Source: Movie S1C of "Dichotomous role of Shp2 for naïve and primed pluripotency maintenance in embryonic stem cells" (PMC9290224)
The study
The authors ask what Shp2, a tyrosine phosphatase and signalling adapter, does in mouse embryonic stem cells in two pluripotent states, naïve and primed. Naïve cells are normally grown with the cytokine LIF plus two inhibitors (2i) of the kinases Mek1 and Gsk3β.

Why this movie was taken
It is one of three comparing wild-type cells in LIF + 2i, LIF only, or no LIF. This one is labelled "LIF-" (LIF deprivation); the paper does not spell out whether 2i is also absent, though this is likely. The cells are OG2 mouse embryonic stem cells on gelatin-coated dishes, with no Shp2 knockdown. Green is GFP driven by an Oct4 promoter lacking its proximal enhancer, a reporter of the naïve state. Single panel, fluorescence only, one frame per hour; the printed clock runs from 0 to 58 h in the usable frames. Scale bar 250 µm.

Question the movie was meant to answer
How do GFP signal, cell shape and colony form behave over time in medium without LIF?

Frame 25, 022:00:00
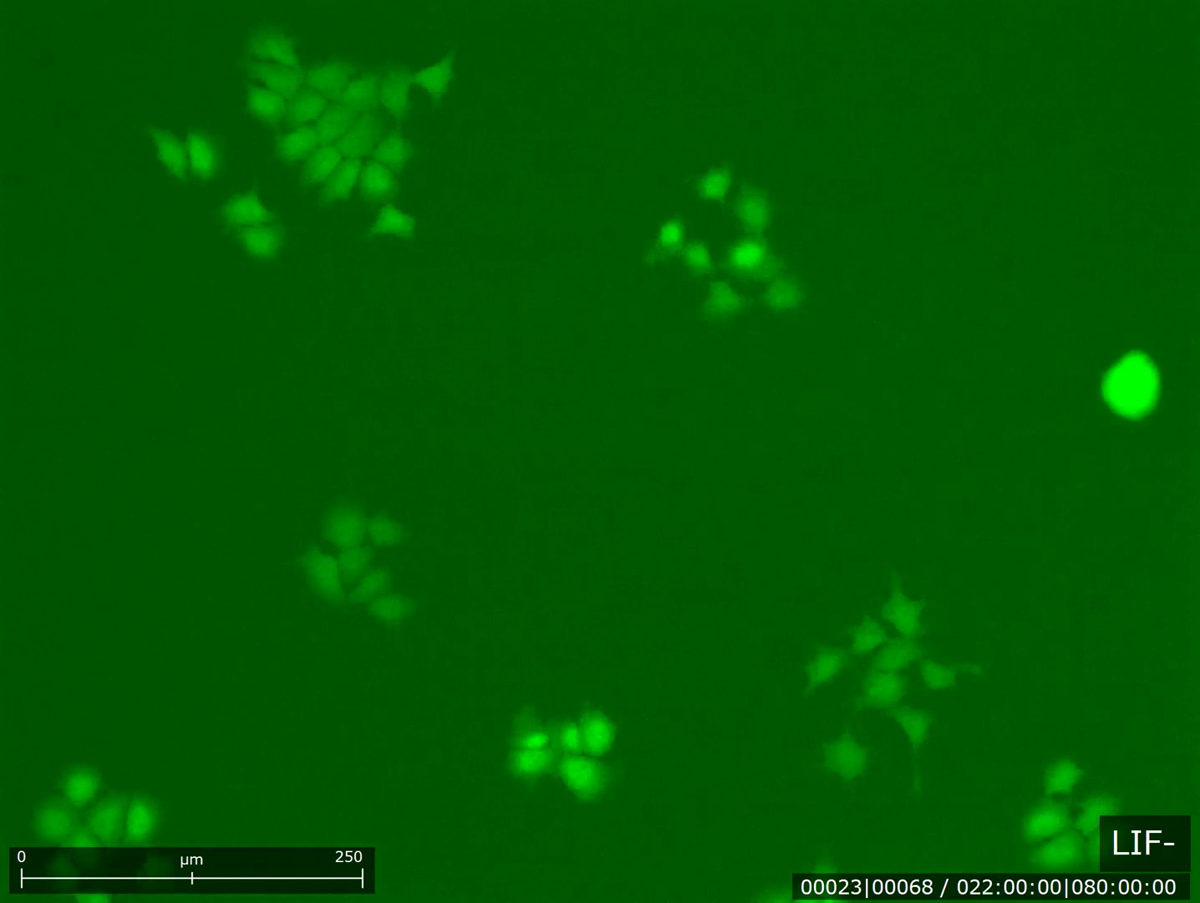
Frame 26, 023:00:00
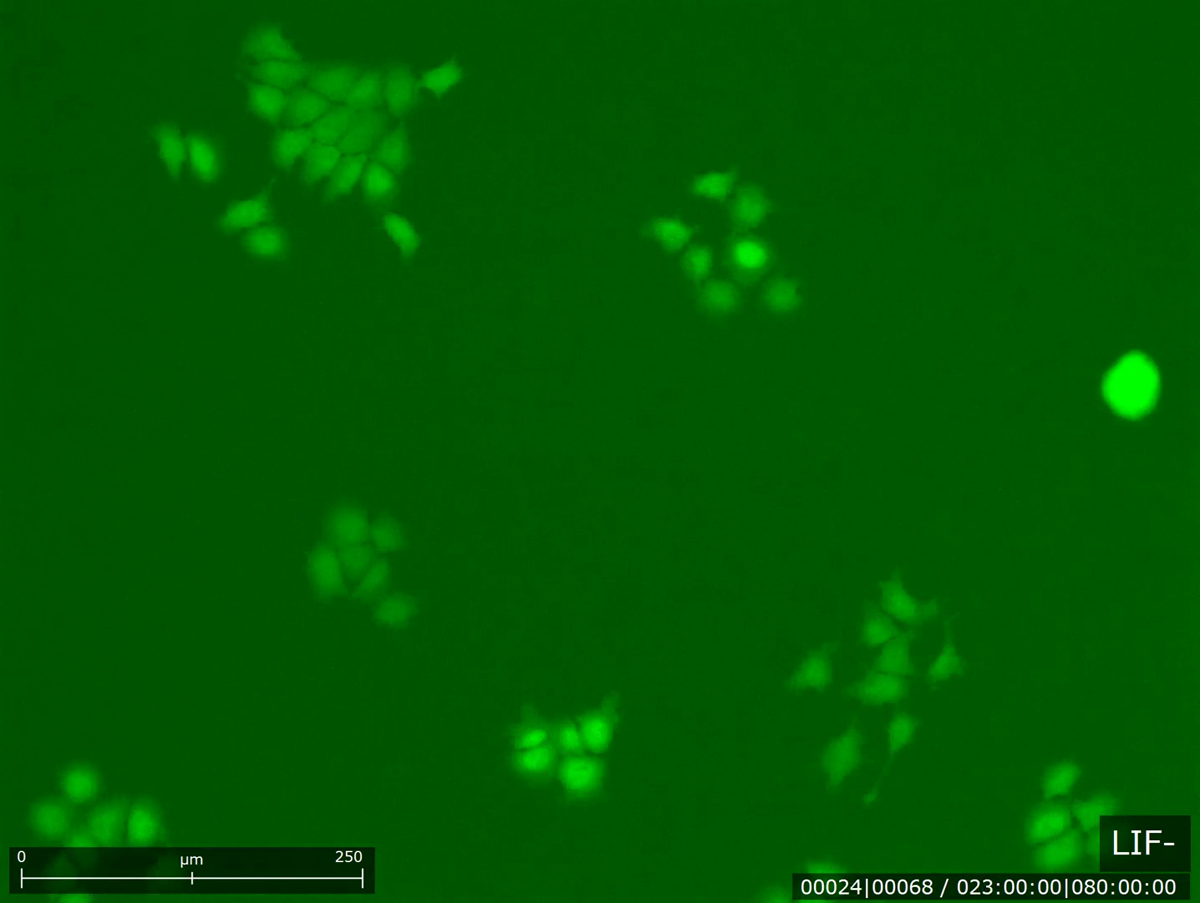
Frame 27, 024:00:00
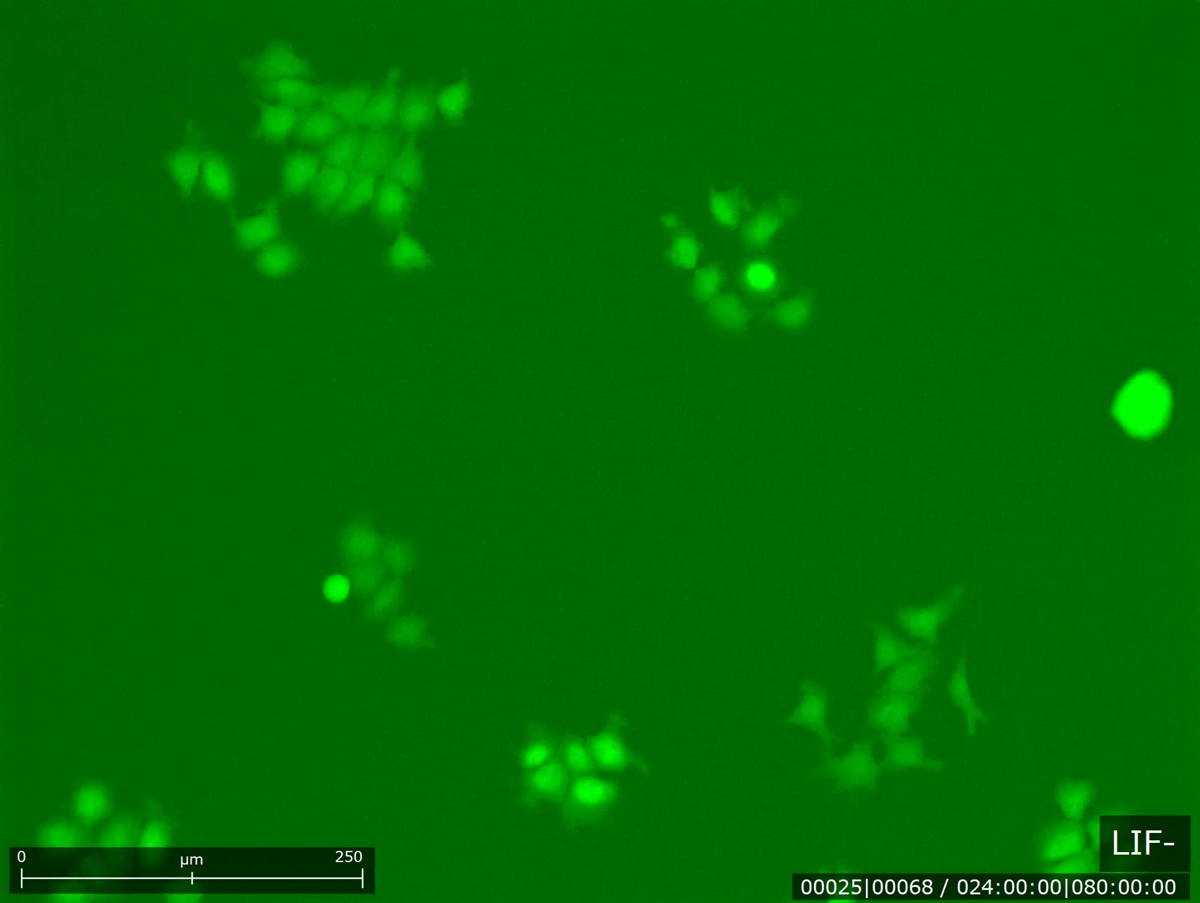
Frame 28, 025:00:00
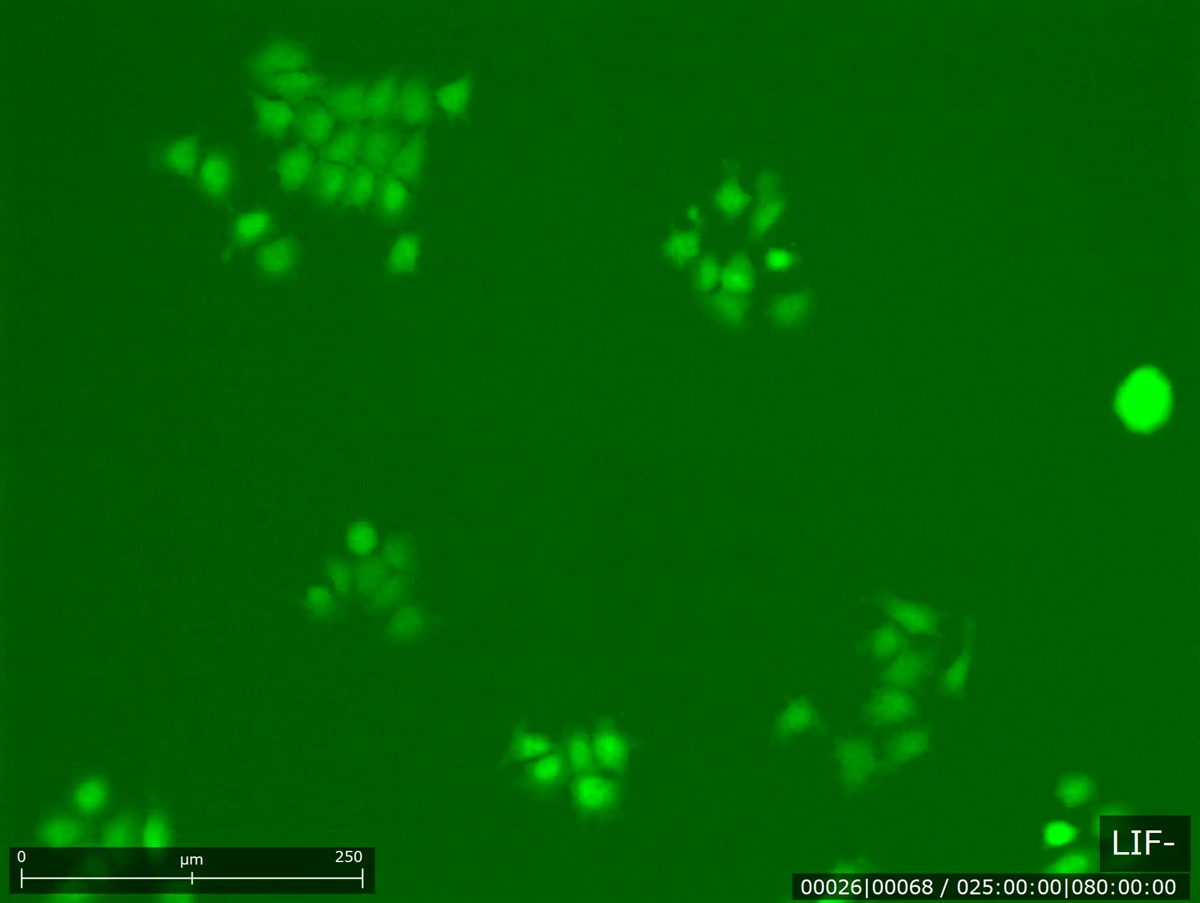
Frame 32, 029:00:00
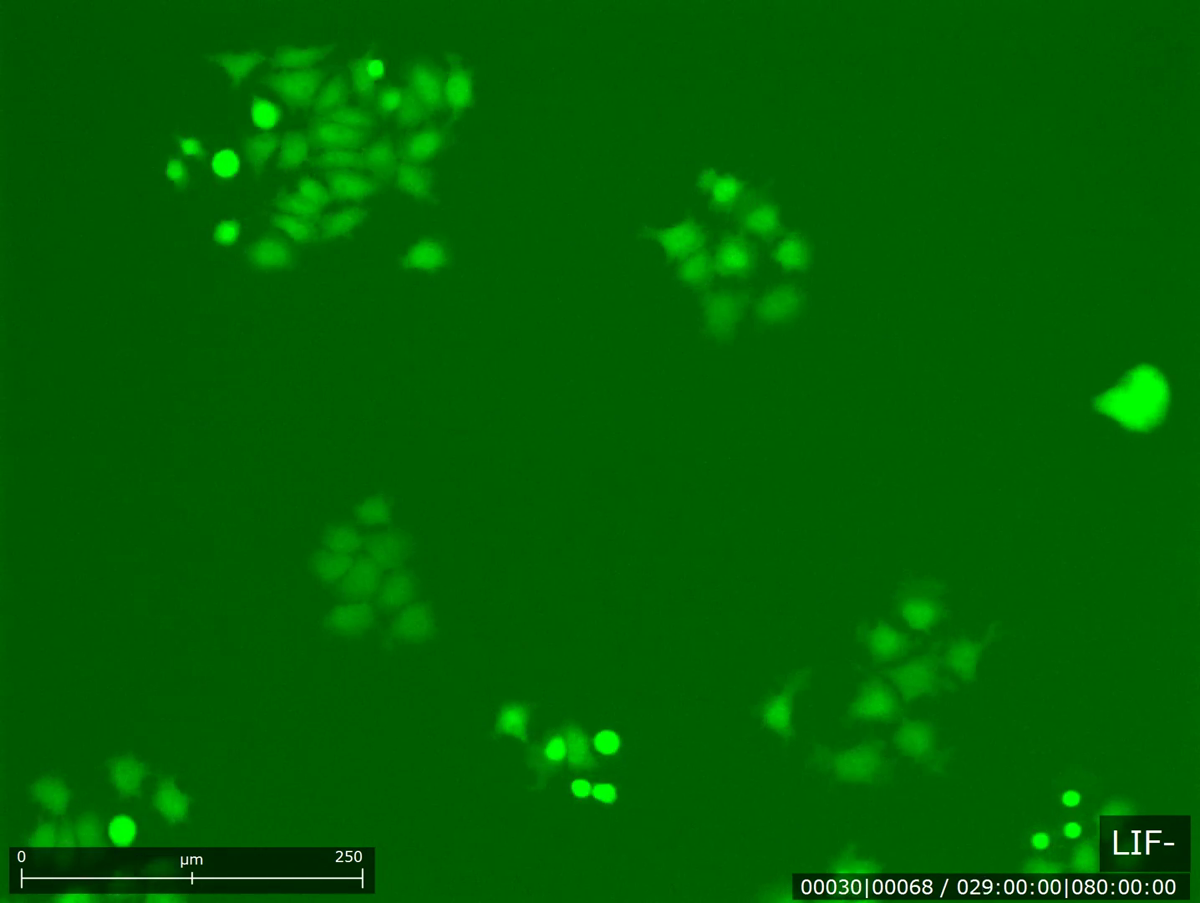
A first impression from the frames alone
A dim half of one clone may descend from a single cell that divided at 18-19 h. Seen: the lowest cell of the four-cell chain is about as bright as its sisters at 16 h, rounds at 18 h, and two dim cells lie at that end by 20-22 h. The lower side then stays dimmer than the upper side at 24, 29, 35, 40, 44 and 53 h, although both sides are spread on the same dish in the same clone. At 47 h a rounded lower cell held about a third of the GFP of a rounded neighbour (note 15), so thinness alone does not explain all of it. Inference: a lower reporter state, or a lower GFP content, may have arisen in one branch of the lineage and been inherited, so exit from the naïve state could be partly clonal and not purely cell by cell. The cells were not tracked continuously, and the dim rounded cell was also smaller, so GFP concentration may differ less than total GFP.

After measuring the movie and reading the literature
Dim cells in one clone share an ancestor
In one clone of mouse stem cells grown without LIF, the four dimmest of ten cells at 38 h all descend from one cell that divided at 18-19 h; they are dim partly because they divided once more than the others and partly because their branch gained less fluorescent reporter.

What cannot be settled comes first. The movie has one stable reporter, no marker of cell identity and one clone resolved well enough to build this tree. It can show who descends from whom and how much GFP each branch holds. It cannot show exit from the naive state, inheritance as opposed to shared surroundings, or a cause.

The observation holds. Four cells of similar GFP content stand in a chain at 13-16 h, the lowest, D, slightly dimmest. D rounds at 18 h and has divided by 19 h. Its daughters are the two dim cells on the lower edge until about 33 h, when both divide; at 38 h the four dimmest of ten cells are all D descendants.

Two things make them dim. They divided once more than the other cells, which halves GFP per cell. Their branch also gained less: 1.3-fold from 17 to 38 h, against 1.6-, 2.1- and 2.9-fold. At 32 h, before the extra division, branch D holds 1.5-fold less than the mean of the others, though only 1.24-fold less than B. Shape is not the reason: totals are conserved, within about 20%, when cells round and divide, and two of two rounded D descendants have about half the concentration of rounded cells elsewhere. Only one of those comparators is from the same frame.

Several measurements limit the inference. A daughter in another branch, B1, also levels off while its sister rises. D grew least in every window measured, so no switch at its division is established. Sisters are more alike than random pairs in mean brightness (1% rank, four pairs, tested after the fact) but not in total GFP (p=0.26); a second clone gives 3-5%, with two links joined by position. D's brightness resembles that of two neighbouring clones. The bright cells may be the odd ones: none of six divided in under about 21 h, against 14 h for both D daughters, and three of the six appear to fragment later. Slow or sick cells that hoard stable GFP could account for much of the contrast.

Repetition was not found in the two other movies opened; their clones could not be resolved.

The source paper's searched text and Figs 1, 2, 3 and 5 contain no tracked lineages; Fig. S1A could not be opened. Correlated timing of exit in sister cells is already known from a better reporter and many cells, and branch-wise inheritance of OCT4 is known in human cells. One study finds no such likeness for Nanog-GFP in differentiation medium. This is a clear single example of a known kind.

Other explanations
1. Extra division alone: accounts for about 2-fold of 3.8-fold, but not the 1.5-fold branch deficit already present at f35 or the lower rounded concentration. About 10% as sole cause.
2. The bright cells are the unusual ones, slow or unhealthy cells that pile up stable GFP. For: at f30 cell brightness medians are 28 (mid-left clone) and 33 (lower-right), D about 31, this clone 44; the slow right-edge and bottom clones are brightest (100, 58). Three of six A-C daughters (A1, B1, B2) round and appear to break into bright fragments at f42-54 (death is inferred from shape). Against: D's descendants fell from 84 to 47 within one cycle. About 50% that this is the chief source of the contrast.
3. Local position shared by sisters: not excluded, about 30%. Other edge cells (A1, A2, C2) stay bright, which argues against a simple edge effect.
4. Thinness, focus or illumination: contradicted by conserved totals and rounded cells (about 3%).
5. Unequal partition at D's division: contradicted, daughters 493+410 against mother 826.

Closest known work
Nearest: PMC7594744 (opened): mouse ES cells with short-lived Rex1-GFPd2; exit generally follows a division and its timing is strongly correlated between sisters. Same: both daughters of one cell change together. Differs: destabilised reporter, many cells, defined medium; it supports the idea far better than this movie can. Left as new: only this reporter and the association, in one clone, of lower GFP gain with shorter cycles.
PMC6120590 (opened): human ES cells; OCT4 similarity decays from sisters to cousins; cell-cycle duration did not predict fate, which speaks against giving cycle length a fate meaning.
PMC11385471 (opened): tracked mouse ES cells; SOX1 onset in sub-branches traced to a common ancestor. Different marker and medium.
PMC5833898 (opened): sisters share interdivision time, but Nanog-GFP is no more alike than in non-sisters in differentiation medium; partly opposite, and warns about GFP half-life and cell size.
PMC3798188 (opened): single-cell expression at exit; no kinship in the passages read. PMC5399622 (abstract only): asynchronous exit.

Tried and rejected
Tested: thinning, focus/illumination, unequal partition, extra division alone. Tracker failures: mid-left clone and both LIF-only clones gave merged or unlinked cells, so no sister statistics there. The 4-cell kinship (C and D as sisters) is suggested by position at f6-10 but unresolved. After about f44, bright fragments and overlap spoil branch totals in the upper part; D-cell fates after f51 were not used. My first version gave the accumulation deficit as 1.9-fold only; 1.5-fold at f35 is the cleaner figure.

